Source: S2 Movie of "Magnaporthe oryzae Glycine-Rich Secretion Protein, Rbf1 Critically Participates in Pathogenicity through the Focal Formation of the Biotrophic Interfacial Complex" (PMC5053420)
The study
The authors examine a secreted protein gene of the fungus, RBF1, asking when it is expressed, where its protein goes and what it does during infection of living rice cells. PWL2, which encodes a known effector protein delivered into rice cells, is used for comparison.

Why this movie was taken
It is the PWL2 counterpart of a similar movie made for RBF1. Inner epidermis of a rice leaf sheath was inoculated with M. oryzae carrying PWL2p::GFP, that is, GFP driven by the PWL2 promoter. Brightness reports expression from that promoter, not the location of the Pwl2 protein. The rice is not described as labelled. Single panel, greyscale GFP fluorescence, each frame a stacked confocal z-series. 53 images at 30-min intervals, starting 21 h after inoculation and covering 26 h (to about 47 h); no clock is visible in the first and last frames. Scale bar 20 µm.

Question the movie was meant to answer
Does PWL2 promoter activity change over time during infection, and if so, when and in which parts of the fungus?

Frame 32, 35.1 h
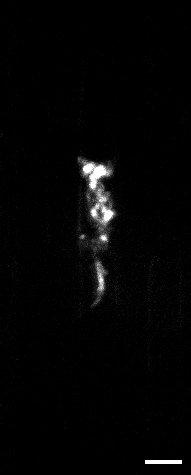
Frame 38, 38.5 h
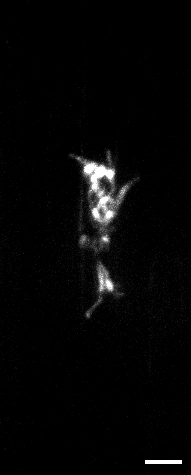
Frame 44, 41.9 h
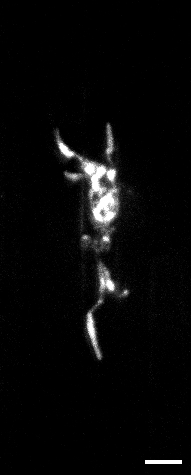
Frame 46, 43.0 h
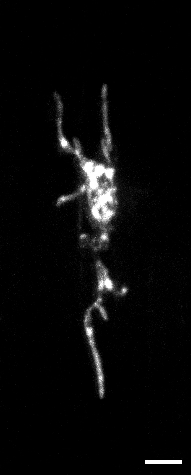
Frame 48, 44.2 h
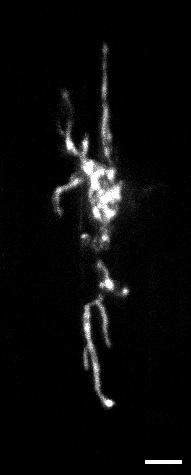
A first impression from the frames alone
The old colony refills with GFP in the first cell, before or together with the take-off in probable new cells. From about 30 to 36 h the central hyphae are thin-edged, patchy and dim. Between about 38 and 42 h the same region fills until most of it is near saturation, while several tips only creep or swell. The second rise is therefore not limited to hyphae past the walls. A colony-wide return of PWL2 promoter activity, possibly triggered by a change in the first host cell, would explain this better than a switch felt only by the tip that crosses. Thicker or overlapping hyphae and cytoplasm flowing back are alternatives. The timing and place are seen; the promoter cause is inferred.

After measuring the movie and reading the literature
Old fungal colony re-brightens as its tips cross
In one filmed rice blast infection, the older hyphae left in the first rice cell regain the PWL2 reporter signal within about half an hour of four escaping tips. The source paper already reports this return of signal around crossing for PWL2, and its spread through the whole colony for the gene RBF1.

First, what is missing: this is one infection in one colour, with saturated projections and no host marker. It cannot show that the PWL2 promoter itself became more active in the old hyphae.

Rice blast fungus fills one living rice cell and then squeezes into its neighbours. PWL2 is switched on during entry into living cells. The first reader saw the old colony fade and then refill with GFP before or together with the escaping tips.

The fade and rise are real. After registration, fixed pixels dimmed until about 37 h and then rose by a median of 1.7x, mostly at 40.5-42 h. Background and wall signal exclude a gain change. The contact-sheet times are wrong. 'Near saturation' fits 31% of the middle of the colony, not most of it.

'Together' holds and 'before' does not. The old colony reached half its rise at frame 40.2, and four tips at 40.1, 40.5, 41.2 and 41.3. Thin projections past the first cell were visible from frame 32, and a hypha on the right was bright by frame 38, before it left the imaged depth.

Several measurements count against a simple colony-wide switch. The top rose before the bottom, the hub barely changed, and a lower branch brightened hours earlier. Hyphal area grew about 40%, fine contrast stayed flat, and the change looks like added signal more than uniform brightening. New or thicker hyphae may therefore account for much of it.

The RBF1 movie is clearer: thin, separate old hyphae brighten about sixfold in two hours, led by the top cell, starting 20-40 min before crossing is obvious. Overlap cannot explain that.

The source paper reports re-induction of PWL2 around crossing in 14 of 29 movies. It describes spread from the top cell to the whole hypha for RBF1. It does not locate the PWL2 return. The nearest independent paper, with short-lived GFP and a constitutive marker, found the same two waves and placed the second in hyphae that had entered adjacent cells. PWL2 expression at this stage depends on Pmk1.

The most likely account is the reported re-induction near exit sites plus colony growth, with GFP spreading through connected hyphae; spread is inferred. A trigger from the first host cell is untested, and dead cells do not support PWL2 expression. What remains new is small: in one infection, the rise was not limited to the tips and ran from top to bottom.

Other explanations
(a) Growth, thickening or overlap in a maximum projection as main cause: about 25%, raised after a check. For: area up about 40%, offset +43, flat contrast. Against: timing shared with the tips, and the same event in RBF1 without overlap.
(b) Simultaneous promoter return in the old hyphae, triggered by the first host cell: about 7%. For: vacuole rupture and host death occur 1.3-2.5 h before spread. Against: top-down order, unequal branches, and PWL2 reporter barely detectable in dead cells. No host marker here.
(c) GFP flowing back from hyphae already past the wall: about 5%. By frame 41 the four exit regions plus the right side held about 13,000 units, while the old colony had gained about 102,000 since frame 33. This is weak evidence: fast synthesis and export, or the right hypha outside the imaged depth, are not excluded.
(d) Gain, focus or bleaching: about 3%. Flat background and falling wall signal argue against it; a local depth change is not excluded.

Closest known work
PMC5053420 (source, opened): the same movie and event; whole-colony spread in words for RBF1 only. Nearest independent paper, PMC8035637 (opened): destabilised PWL2p:EGFP plus constitutive RP27p:tdTomato, two peaks at 25 and 38 hpi, barely detectable at 33 hpi, then strong again in hyphae that spread into adjacent cells (n = 36); living cells needed. Same two waves with the control lacking here; the passages read do not describe refill of old hyphae. PMC12164592 (opened): PWL2 expression needs Pmk1 at crossing. PMC8248803 (opened): host death before spread. PMC4694143 (opened): imaging method, with a PWL2p::GFP movie (its S4) not seen. LEFT AS NEW: only the timing and top-to-bottom order of the refill in one PWL2 infection.

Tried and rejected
Gain step: rejected. Drift: corrected. Onset at frames 34-35: not accepted, partly reverses and resembles flicker. Purely multiplicative brightening: not supported (slope 1.10, offset +43; flat contrast). Uniform colony-wide rise: rejected. 'Refill before any crossing': rejected, since early projections and the right hypha precede most of it. Half-rise as a saturation effect: rejected, the same in pixels with 0% and 31% saturation. My earlier statement that the RBF1 refill began well before any upper tip was narrowed to 20-40 min.

